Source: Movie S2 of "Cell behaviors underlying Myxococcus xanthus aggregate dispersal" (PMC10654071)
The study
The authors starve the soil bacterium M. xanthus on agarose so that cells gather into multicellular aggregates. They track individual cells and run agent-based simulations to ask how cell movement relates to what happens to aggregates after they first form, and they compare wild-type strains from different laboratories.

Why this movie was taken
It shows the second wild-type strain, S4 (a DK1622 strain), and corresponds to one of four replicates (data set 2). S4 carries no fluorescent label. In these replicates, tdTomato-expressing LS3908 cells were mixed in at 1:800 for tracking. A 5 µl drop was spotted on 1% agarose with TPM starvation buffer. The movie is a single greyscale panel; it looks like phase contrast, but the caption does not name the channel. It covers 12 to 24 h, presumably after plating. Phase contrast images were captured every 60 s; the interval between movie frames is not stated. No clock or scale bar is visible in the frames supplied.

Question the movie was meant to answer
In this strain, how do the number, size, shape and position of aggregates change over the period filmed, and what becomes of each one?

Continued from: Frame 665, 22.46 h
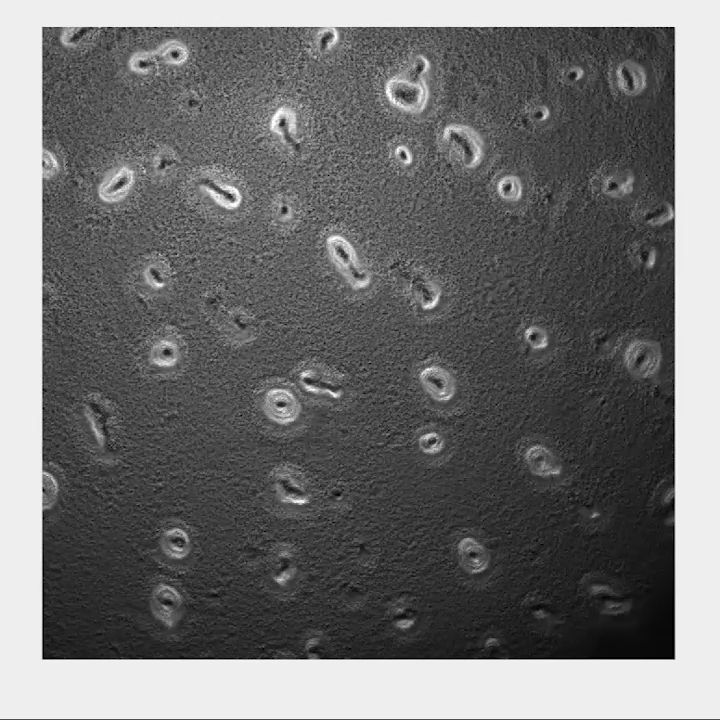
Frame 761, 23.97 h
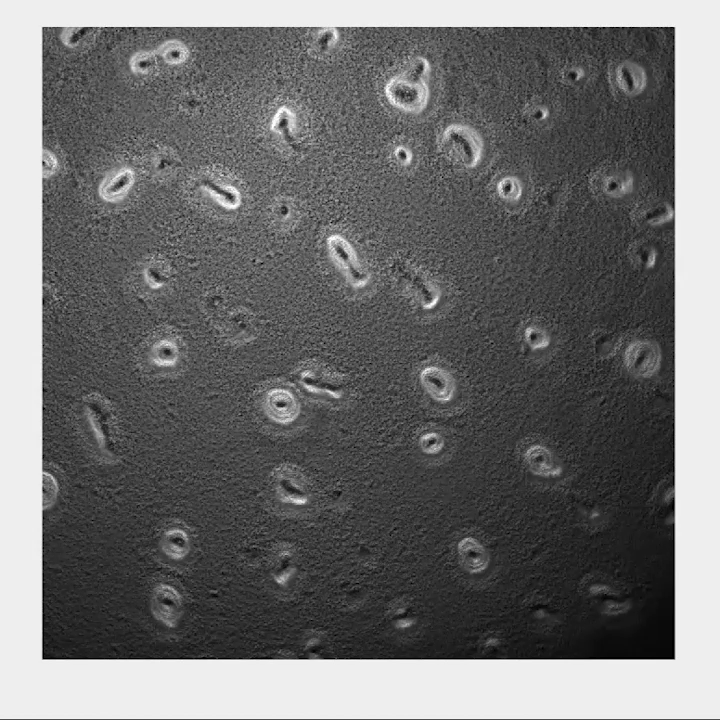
The population ends the movie in a slow phase: large mounds hold their places and rims, while weaker aggregates continue to erode over about 90 minutes. No new mound or fusion is visible. Small mounds at upper right lose rim contrast, a small mound on the left loses about a quarter of its bright rim, and the late mound between the elongated aggregates shrinks to a dark spot in a granular halo. The lower late patch left of centre is nearly level with the mat. Cells probably leave these sites faster than they return, though settling or tighter packing could also lower relief.

The right-hand central ridge gradually loses its side borders, keeping a steep edge only at its lower tip. A ragged trail still marks its upper arm, so the ridge is flattening along its length and has not fully dispersed.

The arched upper-left aggregate ends as two rounded lobes still touching. Overall, most established mounds survive, fitting low dispersal. Sporulation, which might stabilise them, cannot be judged here.

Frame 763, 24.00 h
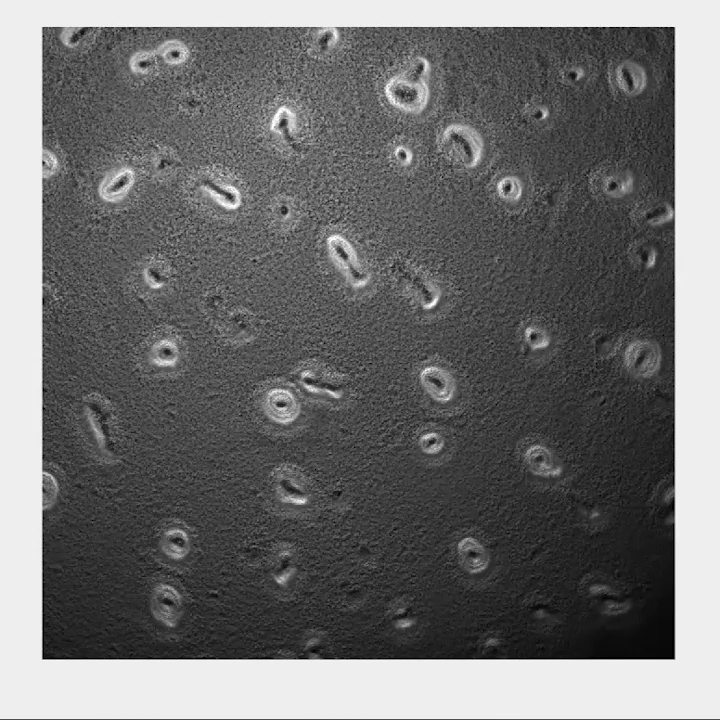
The population does not visibly change over these last two minutes: every mound, ridge and fading remnant keeps its place and outline, and none appears, fuses or disperses. Cells may still be moving through the aggregates, but gains and losses are too small or too balanced to alter their shape in this time. The dark spot between the elongated aggregates keeps its granular halo, and the flattened patches left of centre remain just visible, so the erosion seen over the past hours is gradual rather than a sudden collapse.

The system therefore stops with mixed fates: large, steep-sided mounds have persisted almost in place, several elongated bodies have never rounded up, and mostly small or late aggregates have lost relief. The arched upper-left aggregate's two lobes still touch, so its division is unfinished. Whether the weak remnants would vanish or recover is left open.

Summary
Starving *Myxococcus xanthus* cells glide, reverse and collect into mounds. In other work, cells run longer toward aggregates and move less inside them [PMC7363006], which keeps cells in dense places. At 12 h this S4 population had about ten strongly edged mounds and some twenty faint patches in a rough, continuous mat. By 13.8 to 15.3 h many patches had become enclosed, raised bodies, and the mat looked finer-grained, probably because cells had left it or spread more evenly. From about 14 to 18 h the population remodelled in pulses: about every 40 minutes mounds slackened, then tightened within minutes, in turn from the right and lower parts of the lawn to the upper left. New mounds kept appearing until about 18 to 19 h. The pulses faded by about 18.5 h and shapes then changed slowly. From about 19 to 20 h late patches, small mounds and thin ridge ends lost relief, some leaving granular halos, probably cells returning to the mat. By 24 h most established mounds remained. Cells were not resolved, so recruitment, packing and dispersal are inferred from mound outlines.

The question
This movie answers it partly. Number rises from about ten clear mounds at 12.00 h to roughly 40 to 50 at 17 to 19 h. Few sites then vanish completely, but the area with strong relief falls by about a quarter between 18.0 and 24.0 h as small, late and some elongated aggregates flatten. Large mounds become steeper and more compact, but several elongated bodies never round up. Positions stay nearly fixed: from 17.26 h to the end the mounds followed shifted by less than 1% of the field width. I saw no lasting fusion of separate, established mounds: the ridge near the lower-central mound split into two bodies near 17.1 h, then rejoined as one short ridge by about 22.5 h. The arched upper-left aggregate narrows into two touching lobes (17.26, 19.43, 24.00 h). Final fates of fading remnants stay open.

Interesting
The mounds pulse together but not at the same moment. Tightening starts at upper right of centre, the right margin and the lower lawn and reaches the upper left about half an hour later, and the mat changes with it. The staggered timing argues against focus. I found no comparable shared rhythm in seven mounds of the DK10547 movie. I am confident of the pattern, not the cause: coordinated movement or reversal of cells is one guess, a disturbance of the cell layer another. Tracking the mixed-in labelled cells through a pulse would separate these.

Fate is not set by size alone. Two small mounds that formed by about 17 h diverge: between 18 and 24 h the one below the uppermost mound right of centre loses roughly a quarter of its rim area, while the one between the elongated aggregates loses about 70% and shrinks to a dark spot. Packing, height or local cell supply could differ. Height mapping could test this.

Ridges erode or divide unevenly. The right-hand central ridge loses its upper arm's borders while its lower tip stays steep; the arched aggregate pinches into two lobes, whereas the divided ridge rejoins. Cells may leave one end more readily, or pack around separate centres. The shape changes are clear, the mechanisms guesses. Tracking flux along ridges and across necks would test them.

